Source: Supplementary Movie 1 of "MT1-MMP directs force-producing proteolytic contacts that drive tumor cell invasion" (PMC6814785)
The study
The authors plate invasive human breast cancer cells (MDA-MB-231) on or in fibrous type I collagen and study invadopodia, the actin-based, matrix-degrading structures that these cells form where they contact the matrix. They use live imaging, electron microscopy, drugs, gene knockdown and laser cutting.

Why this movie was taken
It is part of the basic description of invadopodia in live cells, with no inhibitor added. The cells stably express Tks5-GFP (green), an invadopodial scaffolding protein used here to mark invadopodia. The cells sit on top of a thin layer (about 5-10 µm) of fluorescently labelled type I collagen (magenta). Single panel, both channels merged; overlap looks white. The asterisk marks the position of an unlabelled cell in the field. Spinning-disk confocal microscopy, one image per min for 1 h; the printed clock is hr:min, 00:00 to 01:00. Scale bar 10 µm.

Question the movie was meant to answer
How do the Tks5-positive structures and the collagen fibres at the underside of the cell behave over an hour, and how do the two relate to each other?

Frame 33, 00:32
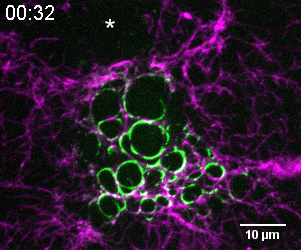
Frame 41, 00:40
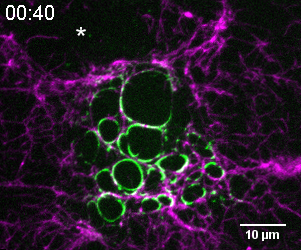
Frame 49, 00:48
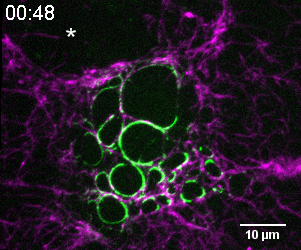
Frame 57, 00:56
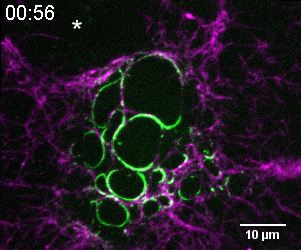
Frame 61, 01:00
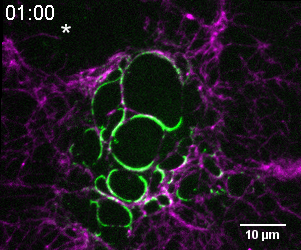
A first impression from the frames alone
Tks5 is concentrated on curved wall segments and is sparse on straight segments of the same ring. Seen: from about 00:37 the central ring's right wall becomes nearly straight and keeps a thin collagen strand with little Tks5, while its curved left, lower and upper arcs stay bright. The upper ring shows the same split: a bright lower-right corner arc ends abruptly where the straight, Tks5-poor right wall begins. At 00:32 the right side of the central ring was still rounded and carried Tks5, so loss of scaffold and loss of curvature roughly coincide. Inference: either the invadopodium bends the fibre toward its convex side and the fibre straightens when the scaffold leaves, or curved membrane and fibre retain Tks5. The notes record uneven Tks5 but do not link it to curvature.

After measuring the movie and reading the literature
Invadopodia scaffold often, not always, marks bent walls
In one cell, two of the three straightest walls around two holes under the cell nearly lack the invadopodia scaffold Tks5 but the third is bright with it, the general link between bent fibres and invadopodia is already published, and whether a fibre straightens as Tks5 leaves cannot be settled here.

Limits first: there is no lag test, no z-stack and no cutting of straight against curved segments, and the whole-ring test did not support a curvature rule (1 of 24 ring-frames significant).

Invadopodia in these breast cancer cells are actin-rich bows and rings along collagen fibres, marked by Tks5. The first reader proposed that Tks5 sits on bent parts of a ring, is sparse on straight parts, and that a wall straightens about when Tks5 leaves.

The contrast is real on the walls named. At frame 53 the upper ring's right wall has curvature 0.07 per um and no Tks5 above background, while the adjoining corner has 0.39 and a signal of 165 with similarly thin collagen. The central ring's right wall is also straight and Tks5-poor. But the wall shared by the rings is equally straight at frames 39-45 and carries 174-196, and a curved inner arc is nearly Tks5-free. So 2 of 3 straight walls are poor, in one cell. Correlations round whole rings are weak; automatic rings lean positive (median 0.28), as do 3 of 4 other movies, on too few rings to count.

The straightening needs two lines told apart. Before Tks5 was lost, the right side held a collagen strand and, outside it, a bowed Tks5 line with a second collagen peak (two peaks in 18 of 19 frames). The strand was straight in 36 of 36 frames, before and after, and a synthetic control shows that bends of 0.2 or more would have been seen. The wall visible at the end was therefore not bent and then straightened. However, the outer collagen line moved inward by about 0.65 um as Tks5 faded and then merged with the strand. Relaxation of that second fibre remains possible; fading, cutting or a focus shift would look similar. Cause is untested.

The sound part is published. The source reports fibre curvature of 0.44 per um with invadopodia and 0.15 without (Fig. 1d, Supplementary Table 1), puts Tks5 on the concave side (Fig. 3), and shows rupture recoil (Fig. 2) but pores that stay open after drug-induced disassembly (Fig. 7 and text). The nearest outside paper, PMC10709148, maps invadosomes to bent and caveolae to straight segments of single fibrils, live as well as fixed.

What is left as new is one exception: a shared wall that flattened, kept dense Tks5, then bowed into its neighbour. It is a single, partly saturated case, of low interest.

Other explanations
A. The bent fibre relaxes as its scaffold leaves. Rejected for the visible strand. For the outer line it survives: about 0.65 um inward shift alongside Tks5 decline. The paper's rupture data show recoil with invadopodia disassembly (Fig. 2c); its drug data show pores not recoiling. About 35% for the outer line.

B. Curvature retains Tks5. For: bright bent corner against dim straight wall at similar collagen. Against: straight shared wall at 170-199; curved arc at 11-38. About 15% as contributor.

C. Collagen amount or fibre identity. For: rho 0.38-0.75 in two rings. Against: lower ring 0.03-0.49; thin-collagen corner is bright. About 50% as contributor.

D. Cell edge, focus or little membrane contact on the right: both poor walls face a dim gap. Untested. About 30% as contributor.

E. Drift, bleaching, saturation: drift at most 0.5 px; saturation caps bright walls and weakens correlations. Under 5% as the cause of the contrast.

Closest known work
- PMC6814785 (source, opened): same cells, marker and Inv+/Inv- curvature comparison. Differs: fixed images, circle fits, no within-ring time course.
- PMC10709148 (opened; nearest outside paper): invadosomes on bent and caveolae on straight segments of the same fibrils, per-pixel curvature, and live imaging with curvature displayed (Fig. 2c-g, Supplementary Video 2). Differs: cortactin against CAV1/CAVIN1 rather than Tks5.
- PMC7480108 (opened): curved TKS5 versus straighter TKS4 invadopodia, between cell types.
- PMC12699180 (opened): no match for curvature or straight.
- PMC4745666, PMC12364889: search results only.
Left as new: only the exception, one straight shared wall that keeps dense Tks5.

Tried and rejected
- Skeleton segments: missed the thin right walls and left almost no Tks5-negative segments. Its correlations were mostly near zero or negative (-0.68 to 0.18), against the curvature link; not used.
- Row-by-row fit: jumped between the two lines.
- First synthetic control: noise was taken from a region containing walls (sd 47), so a 0.3 bend returned 0.20 +- 0.11; redone with lumen noise.
- Outer collagen curvature: trace held at the window edge; only the mid-height position is used.
- Outer Tks5 fits after about frame 40: signal weak.
- Automatic rings elsewhere: most rings filtered out; weak evidence only.
- Lagged correlation not run: strand curvature does not change and the outer line's cannot be traced.
- My first reading, that straightening was simply a misreading, was withdrawn after a check.

